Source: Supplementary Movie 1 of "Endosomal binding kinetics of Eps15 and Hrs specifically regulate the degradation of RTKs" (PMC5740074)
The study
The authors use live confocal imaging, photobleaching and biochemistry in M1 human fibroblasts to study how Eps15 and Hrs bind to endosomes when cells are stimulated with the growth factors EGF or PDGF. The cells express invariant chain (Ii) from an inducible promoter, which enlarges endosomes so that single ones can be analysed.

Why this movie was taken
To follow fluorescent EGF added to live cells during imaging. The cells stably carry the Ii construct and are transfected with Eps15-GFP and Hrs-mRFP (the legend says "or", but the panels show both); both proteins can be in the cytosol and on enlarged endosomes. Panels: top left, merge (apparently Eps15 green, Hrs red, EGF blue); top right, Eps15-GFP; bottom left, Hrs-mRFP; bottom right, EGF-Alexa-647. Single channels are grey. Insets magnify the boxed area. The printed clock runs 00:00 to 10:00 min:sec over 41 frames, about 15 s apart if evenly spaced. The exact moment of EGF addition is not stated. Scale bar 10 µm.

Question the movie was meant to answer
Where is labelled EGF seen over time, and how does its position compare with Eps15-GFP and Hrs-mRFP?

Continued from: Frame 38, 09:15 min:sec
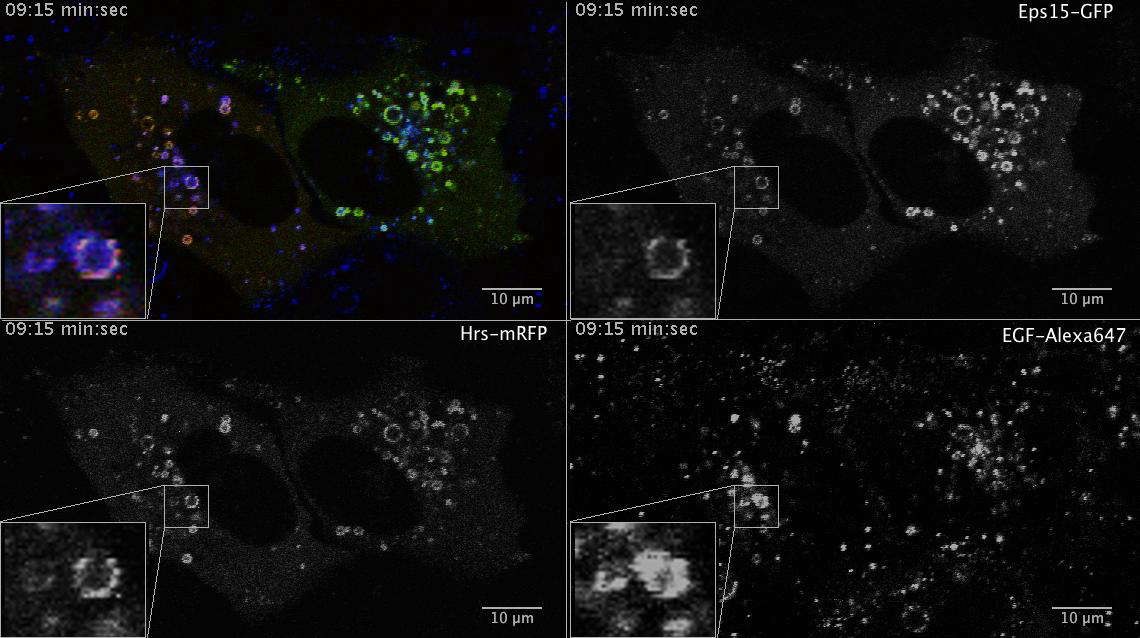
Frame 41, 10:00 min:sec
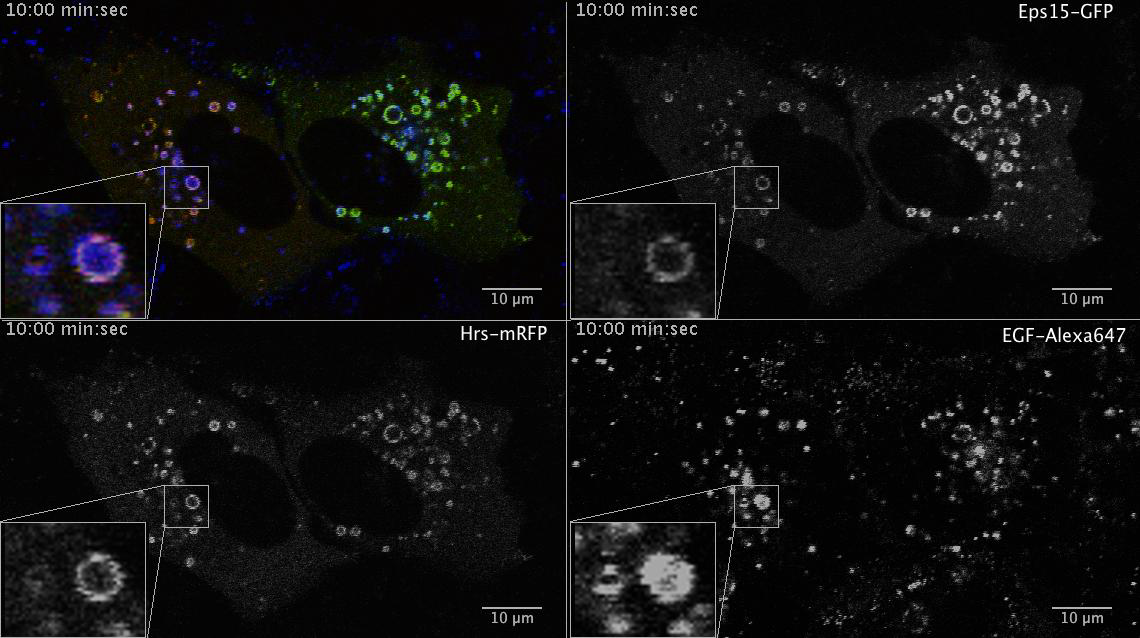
The boxed endosome may have taken in the EGF cargo pressed against it. The EGF-Alexa-647 cluster still overlaps one side at 09:45, but by 10:00 it is gone and the endosome itself is a compact, EGF-filled disc, while a second, separate EGF body beside it persists with little coat. Eps15 and Hrs form a near-continuous ring around this EGF, so some ligand may now be inside the lumen, perhaps on intraluminal vesicles. The centre looked almost as filled at 09:30 and dimmed again at 09:45, so with one final frame the cluster could equally have moved out of, above or below the section.

Above the nucleus, the EGF-bearing pair stays joined at 09:30, separates by 09:45 and remains apart at 10:00, each still coated and carrying EGF. Their two-minute contact was therefore reversible tethering, without complete fusion. In the Eps15-rich cell, a large coated endosome now shows a clearer, still patchy EGF ring, extending its slower loading. Its two coats, and those of the boxed endosome, end about a fifth or more above their level before EGF reached them, while total endosomal coat in the cells stays nearly flat. Over ten minutes EGF has reached membranes already carrying Eps15 and Hrs, with at most modest local recruitment, and focus is not excluded.

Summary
Fibroblasts take up EGF by binding it to surface EGFR and carrying it in small vesicles to early endosomes, where Hrs and associated Eps15 are known to hold ubiquitinated receptors for degradation. Here, both proteins coated the same invariant chain-enlarged endosomes at 00:00, before clear EGF arrival. EGF bathed the cells from 00:15–00:30, and by 01:45 it was granular along their borders, probably receptor-bound. By 03:00 sparse puncta lay deeper, consistent with internalisation. EGF settled on the boxed endosome from 03:15, formed patches around its rim by 04:15 and a nearly complete ring by 05:30. A ring with adjacent EGF bodies persisted at 08:00; by 10:00 EGF filled the profile inside the Eps15/Hrs ring. The Eps15-rich cell loaded about a minute later and less, with a large patchy EGF ring clear at 10:00. Surface EGF declined as interior puncta brightened. Total endosomal coat in each cell stayed nearly flat after 03:00, but both coats on the boxed endosome rose by roughly a fifth as EGF loaded, so modest local recruitment is possible.

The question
EGF is seen first outside and along the cells (00:15–01:45), then in small interior puncta (03:00), and finally on enlarged endosomes already carrying Eps15-GFP and Hrs-mRFP (03:15–10:00). It overlaps both coats at the boxed limiting membrane, most convincingly at 05:30 and 08:00. Overlap grows but stays incomplete: in the Eps15-rich cell, roughly two thirds of the bright EGF area lies on coated structures at 10:00, against very little at 03:00. Many EGF puncta still lack obvious coats, and some coated endosomes lack EGF. The movie answers the location question clearly for the boxed endosome and partly for the population, as only two cells are followed. It does not show that EGF causes a change in coat binding, that ligand remains receptor-bound, or that EGF enters intraluminal vesicles.

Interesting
Three rings that loaded EGF (the boxed one, one above the nucleus and a large one in the Eps15-rich cell) gained roughly 10–30% in both coats, while a large EGF-poor ring in the boxed cell lost signal. EGF-bearing cargo might hold more Eps15 and Hrs on the membrane. My confidence is low: few rings, no unstimulated control, and focus or swelling could contribute. Z-stacks of many endosomes with and without EGF would test it.

EGF fills the boxed profile at 10:00 while both coats remain a ring. This could be inward sorting or fusion with the adjacent cluster, which vanished in that frame; my confidence is low, because similar looks at 06:45 and 09:30 reversed and display saturation could hide a dark centre. Unsaturated z-stacks over longer times, or electron microscopy with gold-labelled EGF, would test this.

EGF bodies beside the boxed endosome carry little Eps15 or Hrs (04:15, 08:00). They may be carriers that acquire coats only after fusion. I am fairly sure of the weak coats, less of their identity. Rab5 and PI3P markers with faster volumetric imaging would help.

Coated endosomes load unequally, and later in the Eps15-rich cell. The delay is moderately clear; its cause is a guess: excess Eps15 might slow delivery, or EGFR levels or endosome maturity might differ. Many cells scored for EGFR and Eps15 levels, with Eps15 titration and Rab5/Rab7 markers, would separate these.

